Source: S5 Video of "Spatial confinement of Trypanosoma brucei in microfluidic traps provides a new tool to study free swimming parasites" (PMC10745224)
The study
The authors build PDMS microfluidic chips with differently shaped microstructures, load them with live, flagellated Trypanosoma brucei (cultured procyclic, insect-stage parasites), and test how shape and dimensions affect the behaviour of swimming cells and whether they can be imaged over time.

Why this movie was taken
It is one of the recordings of the V-shaped design with long arms (arms 78 µm, opening angle 44°). The view is bright field, one panel, with no fluorescent marker; the large V outline is the microfabricated structure. The strain is not stated for this movie; it is probably the parental line 2913, but this is unsure. Procyclic cells are about 20-25 µm long. The caption gives a 1 h observation, but the printed clock reads 00:00 in both the first and last frames, so frame interval and true duration are unsure. Long recordings were made as short bursts at intervals. No scale bar is visible.

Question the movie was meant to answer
How do parasites move and position themselves relative to the V-shaped structure over the recording?

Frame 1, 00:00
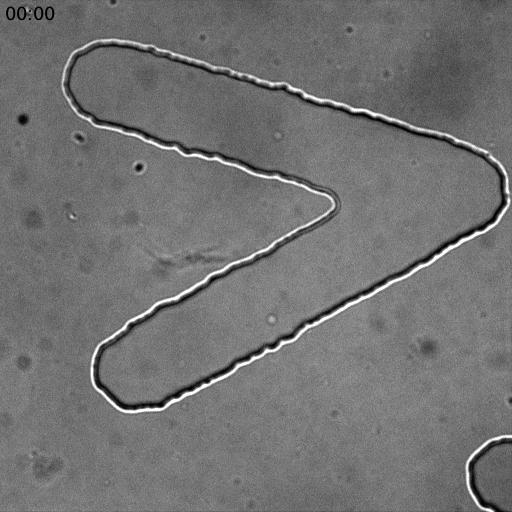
A procyclic *Trypanosoma brucei* cell is an elongated swimmer, its shape held by a corset of microtubules under the membrane. Its single flagellum emerges from a pocket near the posterior end and runs attached along the body to a free anterior tip. From other work, dynein motors bend the axoneme, supported by the paraflagellar rod; waves travelling from tip to base pull the cell forward flagellum first, while reversed waves help it tumble and reorient. In the tsetse fly, such cells swim along and against tissue surfaces. The chip replaces these with a V-shaped PDMS structure, probably a solid pillar surrounded by medium, and asks whether its walls and narrowing notch guide or retain a swimmer that has no chemical reason to stay.

At the start, at least one parasite is probably already in the notch, close to the inner wall of one arm and well short of the apex. It appears as a faint, slender, branched streak roughly one cell long, judged against the 78 µm arms. The blur suggests a cell out of focus or beating quickly; the branching could be body and flagellum, or two overlapping or dividing cells. A single frame cannot show swimming direction or whether the wall is holding it.

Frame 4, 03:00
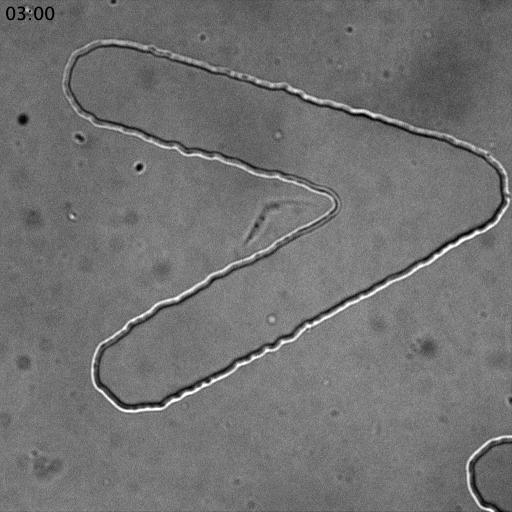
The parasite has moved deeper into the notch, from beside one arm almost to the apex, less than one body length in all, assuming the single cell visible throughout is the same one. By 01:00 it has turned almost in place so its axis points obliquely across the notch, with its granular, tapering, probably posterior end directed toward the near arm and a faint slender end toward the opening. It then makes most of its advance along the arm by 02:00. At 03:00 it is sharply bent, with the thicker, granular body near the wall and the slender, probably anterior, end now reaching toward the apex.

The cell has therefore probably reversed its orientation between 01:00 and 03:00, and which end led the advance cannot be read from these frames. Tip-to-base waves would pull it flagellum first and reversed waves would push it rear first; procyclic cells in culture switch between these within seconds (PMC9536576), far faster than this sampling. The flexible microtubule corset allows the bend.

Net progress is far below the roughly 5 µm/s net and 20 µm/s path speeds measured in free procyclic cells (PMC9536576), suggesting repeated reorientation or wall hindrance, although excursions between frames would be missed. The sharper view now favours one cell over the overlapping or dividing pair considered earlier. Trapping remains unproven.

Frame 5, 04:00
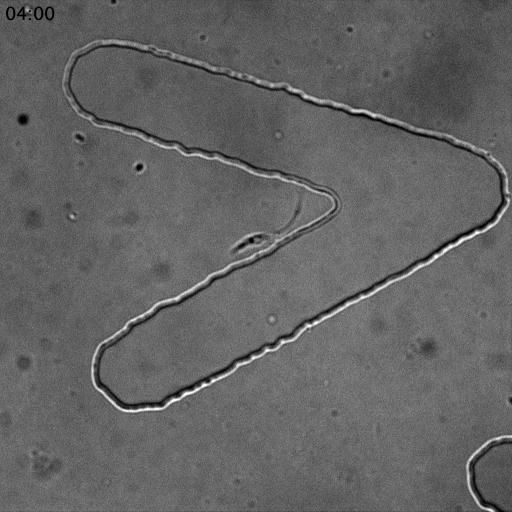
The parasite stays in the notch but gains no further ground; it changes its posture against both walls instead. Its granular, probably posterior body has swung round to lie almost parallel to one arm. The slender, probably anterior, end no longer points into the apex but curves across the notch to the opposite arm. The two ends stay joined, supporting a single cell.

The flagellum probably keeps beating while the walls block its tip, so thrust turns into bending and pivoting rather than forward travel. The narrow anterior seems to bend more than the thick body, which fits the tapering microtubule corset. Near the apex the notch is narrower than the cell is long, so turning out would require sharp bending or backing out by reversed waves.

This curve could also be one phase of the beat or the start of a turn. Remaining here fits steric hindrance, but adhesion or a brief exit and return between frames is not excluded.

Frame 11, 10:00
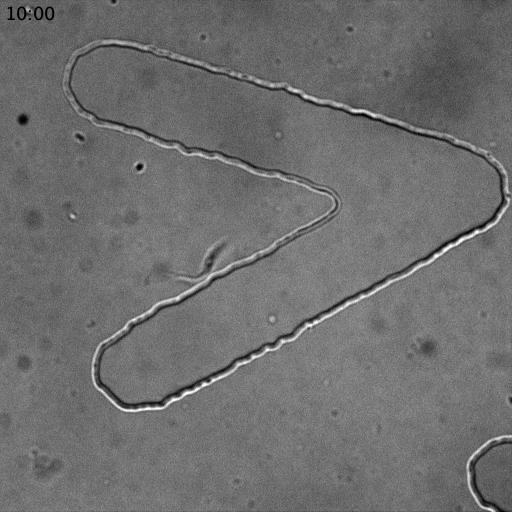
The parasite has turned around inside the notch and now faces out, its anterior reversed by roughly half a turn while its body has backed away from the apex by less than one cell length. It first swings its slender, probably anterior, end off the apex and across to the far arm. From 05:00 to 07:00 it stays nearly in place, its posterior tip close to the near arm while the anterior curve flexes. It then moves into the middle, lines up toward the opening, and by 10:00 presses its anterior along the near arm with the thick body tilted off the wall.

The posterior probably served as a pivot, by contact or brief adhesion, while flagellar beating swept the anterior round; reversed waves may have helped, as in known tumbling. Permanent adhesion is now unlikely. Turning proved easier than I suggested at 04:00, so the notch hinders this cell without locking its orientation. It has not yet left the V.

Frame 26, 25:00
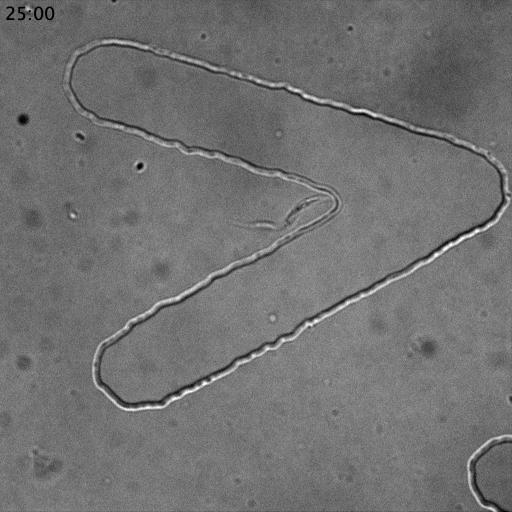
The parasite does not use its outward orientation to leave; instead it ends up backed into the apex. From 10:00 to 18:00 it stays at about the same place on the near arm. Its thick, probably posterior body settles against the wall, while the slender, probably anterior, end changes shape on the open side, even folding into a loop at 11:00, so the flagellum is still working. Then, within the single minute from 18:00 to 19:00, it shifts almost one cell length inward, and its probably posterior end lies at the apex. It stays there to 25:00, its anterior changing between hooked, wavy and nearly straight toward the opening.

Backward travel probably reflects base-to-tip waves with the converging walls guiding the body. In other work, about half of the persistently swimming bloodstream-form trypanosomes among narrowly spaced PDMS pillars reversed their beat and swam backward (PMC3499580). An unseen turn and return within that minute, or reversed polarity on my part, could look the same, and drift in the medium is not excluded. Holding the apex while the anterior remains free suggests steric wedging or transient posterior contact, though repeated failed exits were not seen.

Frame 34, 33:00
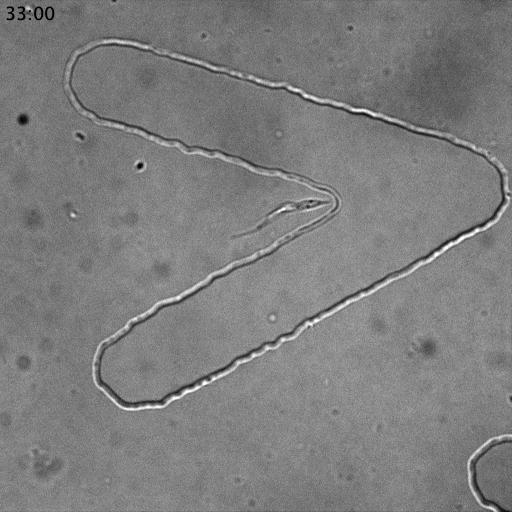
The parasite stays in the apex for the whole interval, pivoting about its rear rather than travelling. Its probably posterior tip remains at or very near the apex wall. The granular body meanwhile alternates between bowing across the notch (26:00, 28:00, 32:00) and lying nearly straight along one arm (27:00, 29:00-30:00), and finally points out along the notch (33:00). The slender anterior changes shape each time, so the flagellum is probably still beating. By 33:00 the cell is nearly extended, with its faint tip free in open medium, which strengthens the polarity I assigned.

A cell facing out with no wall ahead should swim away if its beat were mostly tip-to-base. My earlier steric wedging therefore looks insufficient alone: posterior adhesion to the PDMS is now more likely, though frequent wave reversals pushing it back could also hold it there. Nothing shows the contact itself.

What is probably a second parasite appears at the edge of the field, well outside the V, only at 28:00. It is cut off by the field edge, so its absence a minute earlier and later says little about how fast free cells travel.

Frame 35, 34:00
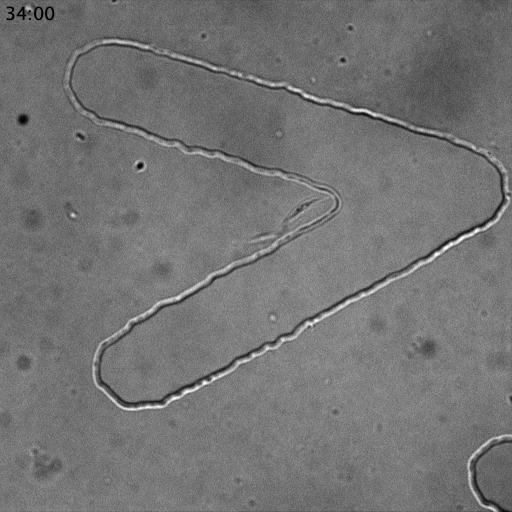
The parasite remains held at the apex and pivots again, without leaving. Its thin, probably posterior tip still reaches the apex wall, while the granular body has swung toward one arm and sits perhaps 2 µm further out. The slender, probably anterior part now meets that arm and bends there, with its end pointing along the wall toward the opening. That end is faint, so it is either beating or out of focus.

The flagellum is probably still generating thrust, and the wall deflects the front of the cell along the arm. The rear between granules and apex looks longer and thinner, as if the body were pulling against a held tip. That modestly favours the posterior adhesion I proposed, although tilt or focus could give the same look, and wave reversals could still be returning the cell. One swing of this size may be just a phase of beating, not the start of an exit.

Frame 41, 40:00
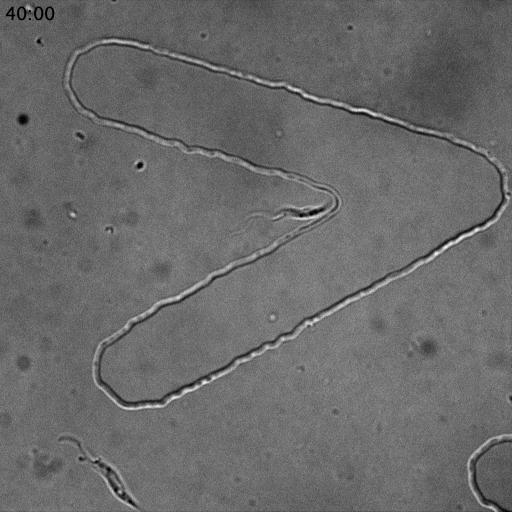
The parasite keeps its rear at the apex and pivots back and forth, still without escaping. Its anterior runs along one arm at 35:00, lies free in the notch at 36:00-37:00, bends against that arm again at 38:00-39:00 as the granular body bows across the notch, and is free and wavy at 40:00. This reversible swinging shows active bending, probably from flagellar beating, about a nearly fixed rear. It further favours posterior attachment, though wave reversals driving the cell back remain possible.

What is probably another parasite shows at the field edge beyond one arm at 37:00 and passes the mouth of the V from 38:00 to 40:00 without entering, moving net one to one and a half body lengths per minute. Its thick end faces its net direction of travel, suggesting backward swimming, unseen turns or drift. Its similar tapering form supports the polarity I assigned.

Drift of the medium cannot be judged from the particles that stay put: those are stuck to the chip or are dirt in the optics, while smaller free ones come and go.

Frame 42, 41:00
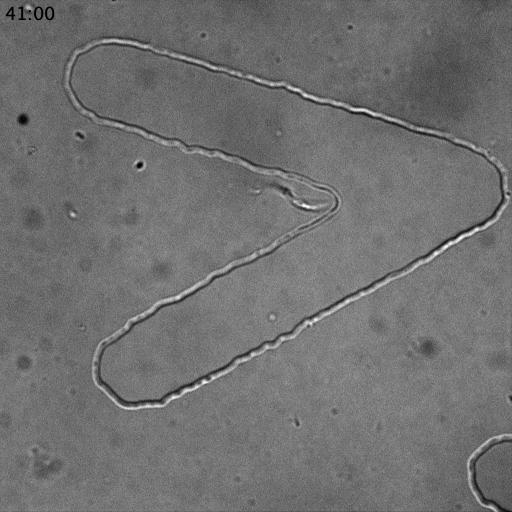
The parasite is still held at the apex and makes another swing, this time also tilting out of the focal plane. Its thin rear still reaches the apex wall, but the body now makes an S-bend: it sags across the notch near the rear, then its front sweeps to the opposite arm from the one its body lay beside at 40:00. The front is blurred, with only a faint, separate-looking bright piece beyond it that is probably part of the flagellum, so it has likely lifted or dipped relative to the rear. Trypanosomes are known to beat in three dimensions, and a cell fixed at one end could sweep its free end this way. The granules no longer stand out in the rear, which tilt could explain without any outward movement.

The second parasite has left the field within the minute while this one stays, fitting local retention at the apex. Posterior attachment and repeated backward swimming both remain possible.

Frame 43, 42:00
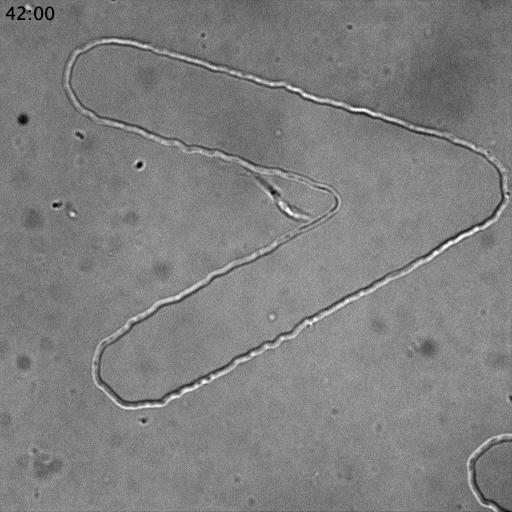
The parasite's rear has let go of the apex, its first clear outward shift since it backed in by 19:00. Its thin, probably posterior tip now meets the wall of one arm about 5 µm from the apex, roughly a quarter of a cell length, and the granular body has moved outward with it. The slender anterior reaches the opposite arm, so the cell bridges the notch. It is in focus along most of its length again, so the tilt at 41:00 was reversible.

Tip-to-base waves probably pulled the cell outward until the far wall blocked its front, although the beat is not resolved. This weakens the fixed posterior attachment I favoured: any adhesion was temporary or could slide, and wedging with repeated backward swimming now fits about as well. A thin rear end hidden along the wall edge could still reach the apex. The cell remains inside the V, so this is release from the apex, not yet escape.

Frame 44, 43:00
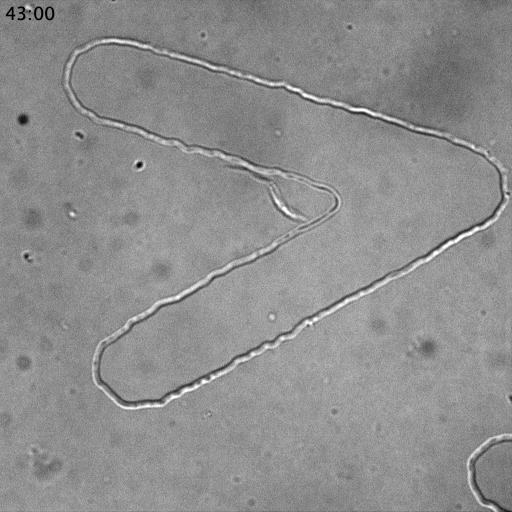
The parasite stays braced across the notch, but its front has turned along the wall toward the opening. Its thin, probably posterior tip meets one arm at almost the same place as at 42:00. The body arches to the opposite arm, and there the slender, probably anterior, part bends sharply and lies along the wall for roughly 8 µm, judged against the 78 µm arms. More of the cell is visible than before, probably because the anterior was out of focus or hidden at the wall edge, not because the cell grew.

The far wall therefore deflects the front rather than simply blocking it, as I suggested at 42:00. Flagellar thrust probably presses the flexible anterior against the PDMS and turns it outward, although the beat is not resolved. The rear staying put while the front reorients suggests renewed posterior contact or bracing between the arms; one interval cannot separate these. The cell now points outward, but its body has made no clear progress toward escape.

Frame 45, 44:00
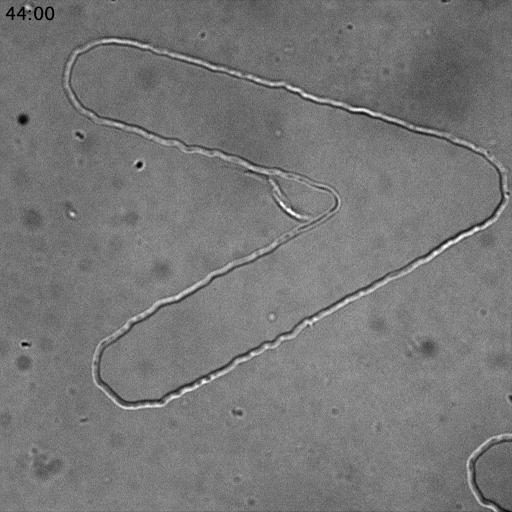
The parasite holds its braced posture across the notch for a second minute and makes no clear progress toward the opening. Its probably posterior tip still meets one arm at nearly the same place, and its slender anterior is still bent outward along the other. A pose this persistent is unlikely to be just one phase of the beat, and it supports the bracing or renewed posterior contact suggested at 43:00. These two remain inseparable.

The changes are small: the body bows slightly more smoothly, the front along the wall looks fainter and shorter, and the middle now shows two offset, partly parallel strands. These are probably the flagellum and cell body seen side by side as the cell rolls or beats, though focus could contribute. Continued beating is therefore likely but not resolved. Small particles in the open medium appear and disappear over the same minute, so the parasite's retention is local to the notch.

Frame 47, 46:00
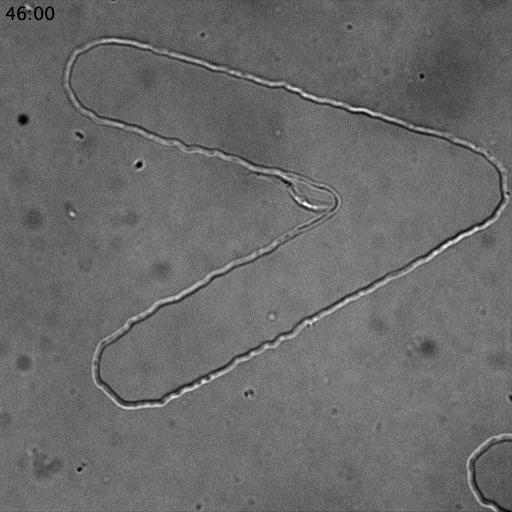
The parasite backs into the apex again: between 44:00 and 45:00 its bracing gives way, and its probably posterior tip moves inward by roughly a quarter of a cell length, from one arm to the apex region. The granular body and its contact with the opposite arm also shift inward, so this is more than a pivot. The slender, probably anterior, end extends toward the opening and curves free of the wall at 45:00.

Base-to-tip waves could push the cell inward between the converging arms, but the bent cell may also have straightened and slid its rear inward. This first clear release and return weakens fixed adhesion as the explanation for retention and favours repeated backward movement, perhaps with brief contact.

By 46:00 the rear has stayed put, while the anterior lies faintly against the arm. The dark point at the bend is probably body and flagellum overlapping. Continued reshaping suggests the flagellum still works, although its beat is not resolved.

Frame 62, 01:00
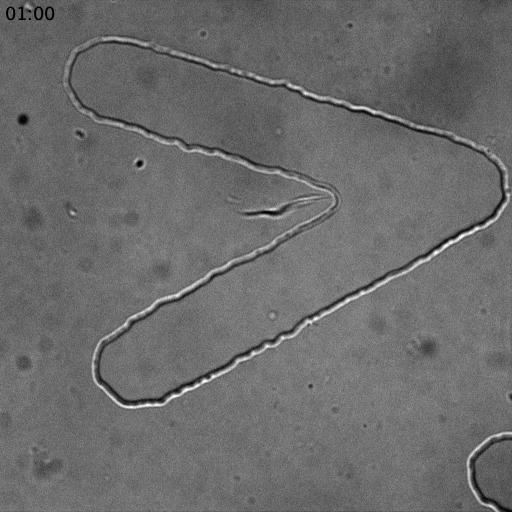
The parasite keeps its rear at or near the apex and pivots repeatedly instead of leaving, but it also makes a second brief outward slip. Its granular body lies toward one arm at 48:00, then shifts across the notch by 54:00. Its slender, probably anterior, end meets the opposite arm at 56:00, and at 58:00 runs beside it with a hooked tip. At 59:00 the rear of the body instead meets that arm about 4-5 µm from the apex, almost as far out as in the release at 42:00-44:00, while its front waves freely in the notch. A minute later the rear is back. A faint strand along the wall might still have joined it to the apex, so this slip may be partial.

By 01:00, probably 61 minutes with the minute counter having wrapped, the cell is almost straight and points into open medium. The changing front suggests the flagellum is still active, although wave direction is not resolved. The darker front and lost granules at 01:00 probably reflect roll or focus rather than outward travel, and the faint streak beside the front could be displaced flagellum.

Such a long hold with a free front is hard to explain by wedging alone, and two slips and returns argue against a fixed anchor. Reversible or sliding posterior contact, or repeated backward pushing into the converging walls, would fit both.

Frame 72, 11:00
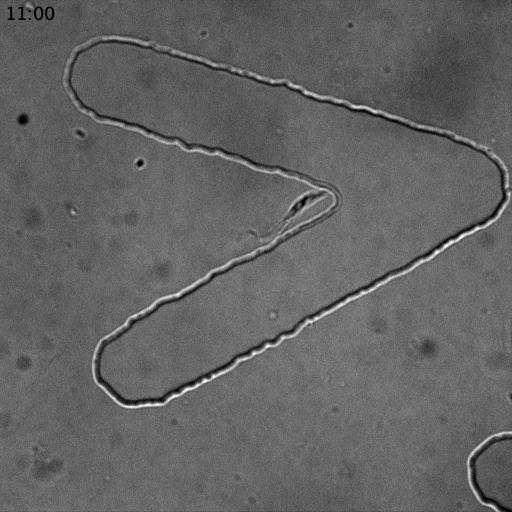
The parasite swings across the notch by 03:00 and then settles, with its body almost motionless at the apex through 11:00. Its probably posterior tip meets the apex wall, the granular body slants across the gap, and the slender, probably anterior, part reaches the opposite arm. Only the faint front clearly keeps reshaping: it lies along that arm at 03:00, curves off it by 06:00, and is sharply bent at 09:00 before reaching outward again at 11:00.

Flagellar bending therefore probably continues near the tip, where the body is thinnest, but no longer turns the cell. Contact at the apex and along the arm could brace it passively; posterior adhesion or weaker beating after about an hour would look the same. An identical resting pose between faster movements is also possible at this sampling.

The granules reappear near the apex while the cell's overall reach stays similar, supporting roll or focus rather than travel at 01:00. If the clock did wrap, retention now extends to about 71 minutes.

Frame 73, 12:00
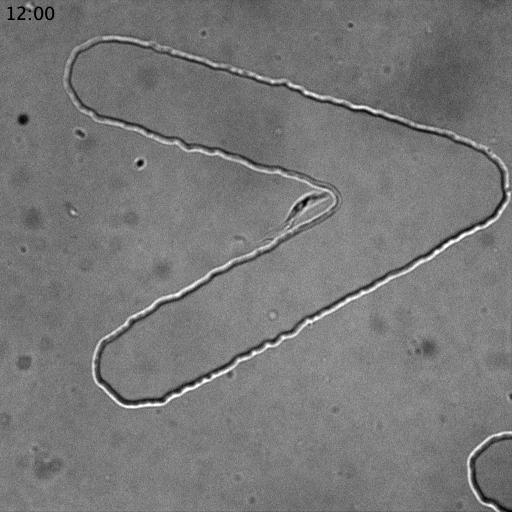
The parasite stays braced between the apex and one arm, and only its bend and its front change. Its probably posterior tip still reaches the apex wall and the granular body has barely moved, but the body now arches slightly more across the notch before dipping to the arm. The slender, probably anterior, part lies closer along that wall, and its faint hooked end sits perhaps 2-3 µm nearer the opening.

The flagellum is therefore probably still bending the thin front, although the beat is not resolved. With the rear held or wedged and the front deflected by PDMS, that force would flex the body rather than carry the cell away. A slight roll could also make the arch look stronger, and the farther reach of the tip may be only another beat phase, since the rear has not followed. This continues the settled state seen by 11:00 and does not separate passive bracing from posterior adhesion.

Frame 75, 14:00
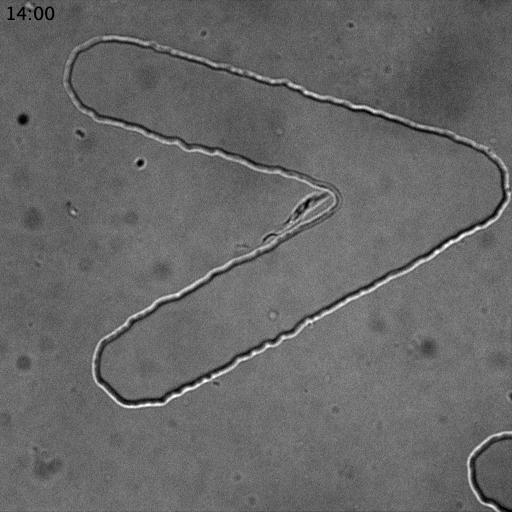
The parasite stays docked at the apex while its slender, probably anterior, part bends actively, so the settled state described at 11:00 is not a loss of flagellar activity. At 13:00 the front lifts off the arm and forms a shallow S-shaped wave. By 14:00 it makes a tight arch close to the wall, with a faint tip beyond it, the link between them probably out of focus. Bends this strong in a stiff flagellum probably require dynein-driven beating, though one frame per minute gives neither frequency nor wave direction.

The probably posterior tip keeps its place at the apex. The granular body only loses some of its arch and settles slightly closer to the arm, which could include a small roll. Since the body stays put while the front is clear of the wall, contact at the front is not needed to hold the cell. That modestly favours posterior adhesion, or wedging between apex and mid-body. The tip's reach changes little, so the cell is not escaping.

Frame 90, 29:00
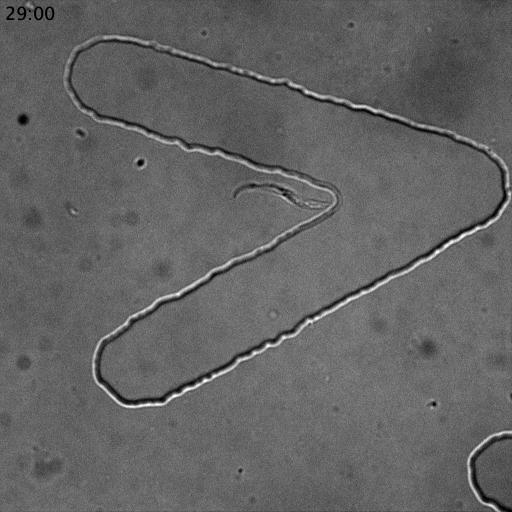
The parasite ends its long braced rest and becomes a free wave held only by its rear. Until 19:00 its body barely moves and its front stays arched against the arm. By 22:00 the slender, probably anterior, end straightens into the notch, and by 24:00 the granular body has swung off its slant to point toward the opening. At 26:00 the front carries several bends in a row, the clearest sign yet of an active flagellar beat, which argues against beating having failed; wave direction is still unresolved.

By 29:00 the mid-body and front are clear of both arms, yet the thin rear still reaches the apex. This makes the wedging between apex and mid-body I suggested at 14:00 unlikely to be required, and favours reversible posterior adhesion, although repeated backward swimming into the apex remains possible. The granules lie farther out, but the tip's reach matches 26:00, so roll, focus or slight stretching of a bent rear is likelier than escape.

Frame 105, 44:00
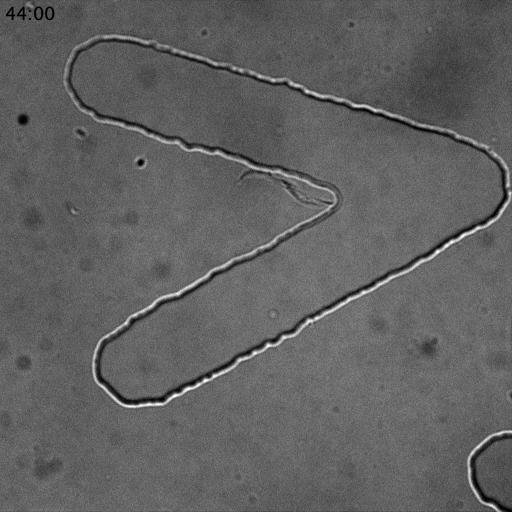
The parasite gives up its free waving posture and settles back into a brace across the notch, with its rear still at the apex. Already at 30:00 its granular body slants toward one arm and its slender, probably anterior, part lies against that wall. The contact loosens slightly at 34:00, and the body then keeps almost the same pose to 44:00.

The thrust of the front probably swings the cell about its rear until the PDMS stops it. The front does not freeze there. Behind the tip it bows off the wall at 36:00 and 38:00 but lies flat between and afterwards, and the hooked bend at its end shifts back along the arm by about 4-5 µm between 37:00 and 41:00 before moving outward again by 44:00. A fainter piece beyond the hook at times suggests the tip leaves focus. The flagellum is therefore probably still bending against the wall, with the body held rather than the beat stopped; frequency and wave direction are not resolved. In other work, backward-swimming trypanosomes often show such hook-like bends (PMC3499580), but a single shape cannot tell beat direction here.

The constant rear position fits reversible posterior adhesion, but with the front against the arm, bracing could again contribute. Alternating brightness in the rear probably reflects roll or focus.

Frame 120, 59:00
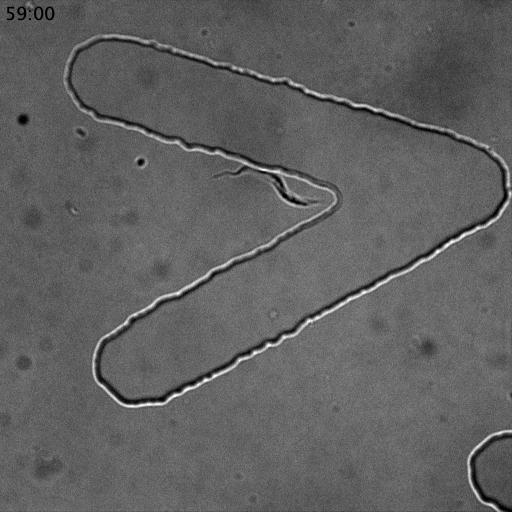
The parasite stays in the notch with its front braced on one arm, but becomes more mobile and ends slightly farther out. By 46:00 its slender, probably anterior, end unfolds from the hook and reaches about 3 µm nearer the opening. It carries a strong S-bend at 49:00, flattens at 52:00 and 56:00, and is wavy again at 54:00 and 59:00. The flagellum therefore probably still bends strongly, though its beat is not resolved.

The body alternates between granular and dark, smooth appearances, probably through roll or small focus changes. At 59:00 both ends lie farther out, the visible rear about 2-3 µm short of the apex. Tip-to-base thrust may have begun to slide the cell outward, which would mean posterior contact is loosening; an out-of-focus rear tip could mimic this. This is not escape. If the minute counter wrapped, retention nears two hours, conflicting with the stated 1 h, so absolute rates remain unsure.

